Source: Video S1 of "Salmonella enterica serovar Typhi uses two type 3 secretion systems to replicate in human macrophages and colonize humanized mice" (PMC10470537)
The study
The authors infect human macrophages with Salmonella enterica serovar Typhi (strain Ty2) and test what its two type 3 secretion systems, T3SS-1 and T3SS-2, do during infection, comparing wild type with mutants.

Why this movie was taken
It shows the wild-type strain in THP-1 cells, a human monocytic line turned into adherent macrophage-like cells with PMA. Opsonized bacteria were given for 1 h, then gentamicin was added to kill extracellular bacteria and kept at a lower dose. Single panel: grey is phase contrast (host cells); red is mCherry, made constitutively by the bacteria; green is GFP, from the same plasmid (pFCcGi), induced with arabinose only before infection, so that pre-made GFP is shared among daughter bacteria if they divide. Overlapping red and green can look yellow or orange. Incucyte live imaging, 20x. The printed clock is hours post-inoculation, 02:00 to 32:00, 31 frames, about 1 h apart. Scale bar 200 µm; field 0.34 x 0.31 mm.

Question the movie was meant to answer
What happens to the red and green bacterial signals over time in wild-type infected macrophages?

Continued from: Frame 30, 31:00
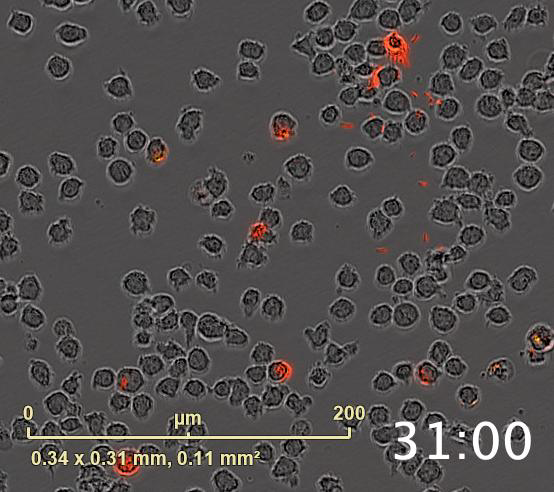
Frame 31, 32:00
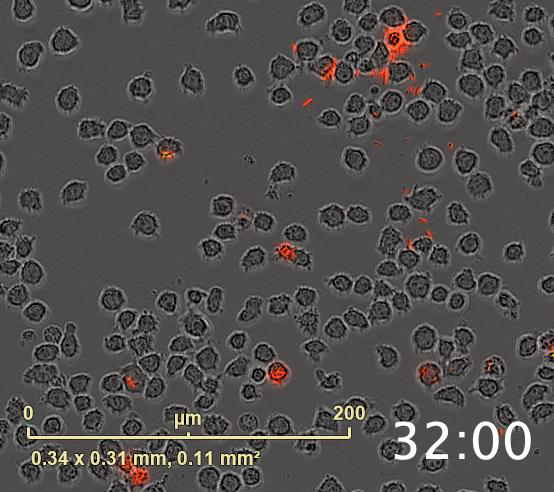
Released Typhi is now trapped among macrophages packed around the ruptured host, but productive new infection remains unproven. mCherry fills gaps beside the corpse and borders nearby cells, while free rods lie in open space and a few foci touch macrophages roughly 125 µm away. The cell that gave the best hint of uptake cannot be found with its foci, so that hint is not confirmed. A distant macrophage now carries small foci, but it could have crawled in already infected.

The ragged host moves about 20 µm with its neighbour, its mCherry still uneven. A host near the lower edge, compact at 31 h, now shows two irregular patches, suggesting possible fragmentation. The mCherry-rich host in the open area is missing, perhaps having joined the crowded cells about 45 µm away.

GFP persists in the small host and at the far margin. The field's mCherry signal is now roughly seven times its 2 h value, carried by a minority of hosts and by the released bacteria. Little-divided bacteria thus coexist with mCherry-rich, GFP-poor populations, consistent with uneven but continuing replication and at least one late release.

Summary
Macrophages engulf opsonized Typhi into vacuoles, where bacteria may persist or divide. Division dilutes preloaded GFP while mCherry continues to be made. At 02:00 a minority of hosts carried small foci, many with both reporters. By 06:00 nearly all macrophages had rounded, infected or not. From about 06:00 in the fastest host, and after 11:00 in a slower one, mCherry rose with little GFP, best explained by replication, while other hosts kept GFP-positive bacteria. From 17:00 to 25:00 hosts moved and their loads shifted between one side and the whole cell, which hid continuing growth: the heaviest host more than doubled its mCherry. Scattered cells ballooned from 05:00 onward, probably dying lytically, some with little or no visible load. The heaviest host, about eightfold brighter at 27:00 than at 10:00, looked damaged at 26:00–27:00 and had very probably ruptured by 28:00, scattering mCherry-positive bacteria. By 32:00 these lay free, in gaps between macrophages and against their borders; productive reinfection was not shown. Most macrophages stayed intact, without visible bacteria.

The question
In wild-type infection, total mCherry rises roughly sevenfold from 02:00 to 32:00, mainly after 10:00 and in a minority of macrophages. GFP-positive area falls to about a third by 06:00, then fluctuates without a clear trend, remaining in a few hosts to 32:00. This fits uneven replication beside a little-divided population. One host's mCherry stays flat to 11:00 and then rises about fivefold by 30:00, while bacteria in a ballooned corpse do not brighten over the same period (apart from a focus flare at 15:00), so display changes do not explain the gain. In the companion movie of the mutant lacking both systems, mCherry area instead falls by about two-thirds. The movie answers the question clearly for mCherry but less so for GFP: most GFP loss precedes the mCherry rise, and GFP is also more acid-sensitive and can be lost from killed bacteria [PMC11150401]. Uneven loading, host movement through one small field and hourly sampling add uncertainty, and a double mutant cannot separate the roles of T3SS-1 and T3SS-2.

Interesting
1. Little-divided bacteria persist. A small moving host and one at the far margin retained GFP to 32:00, suggesting slow-growing or non-growing Typhi. I am fairly confident of little division, but not of viability. Sort GFP-high and GFP-low hosts, plate for live bacteria, and test regrowth and antibiotic tolerance.

2. Visible load and lysis are uncoupled. Several lightly loaded or apparently uninfected cells ballooned, the first by 05:00, while the heaviest host survived until about 26:00–28:00. Soluble bacterial products or differing inflammasome sensitivity could contribute. Confidence is moderate, since dim bacteria could be missed. Add a membrane-impermeant dye, measure LDH, block caspase-1/4 or gasdermin D, and include uninfected controls.

3. Macrophages pack around the ruptured host at 29:00–32:00. They could be attracted by bacterial products or dying-cell signals and then take up bacteria. Confidence is low, as this is one event among cells that regroup constantly. Image every few minutes, compare with random regrouping, and use inside/outside staining plus a viability reporter.

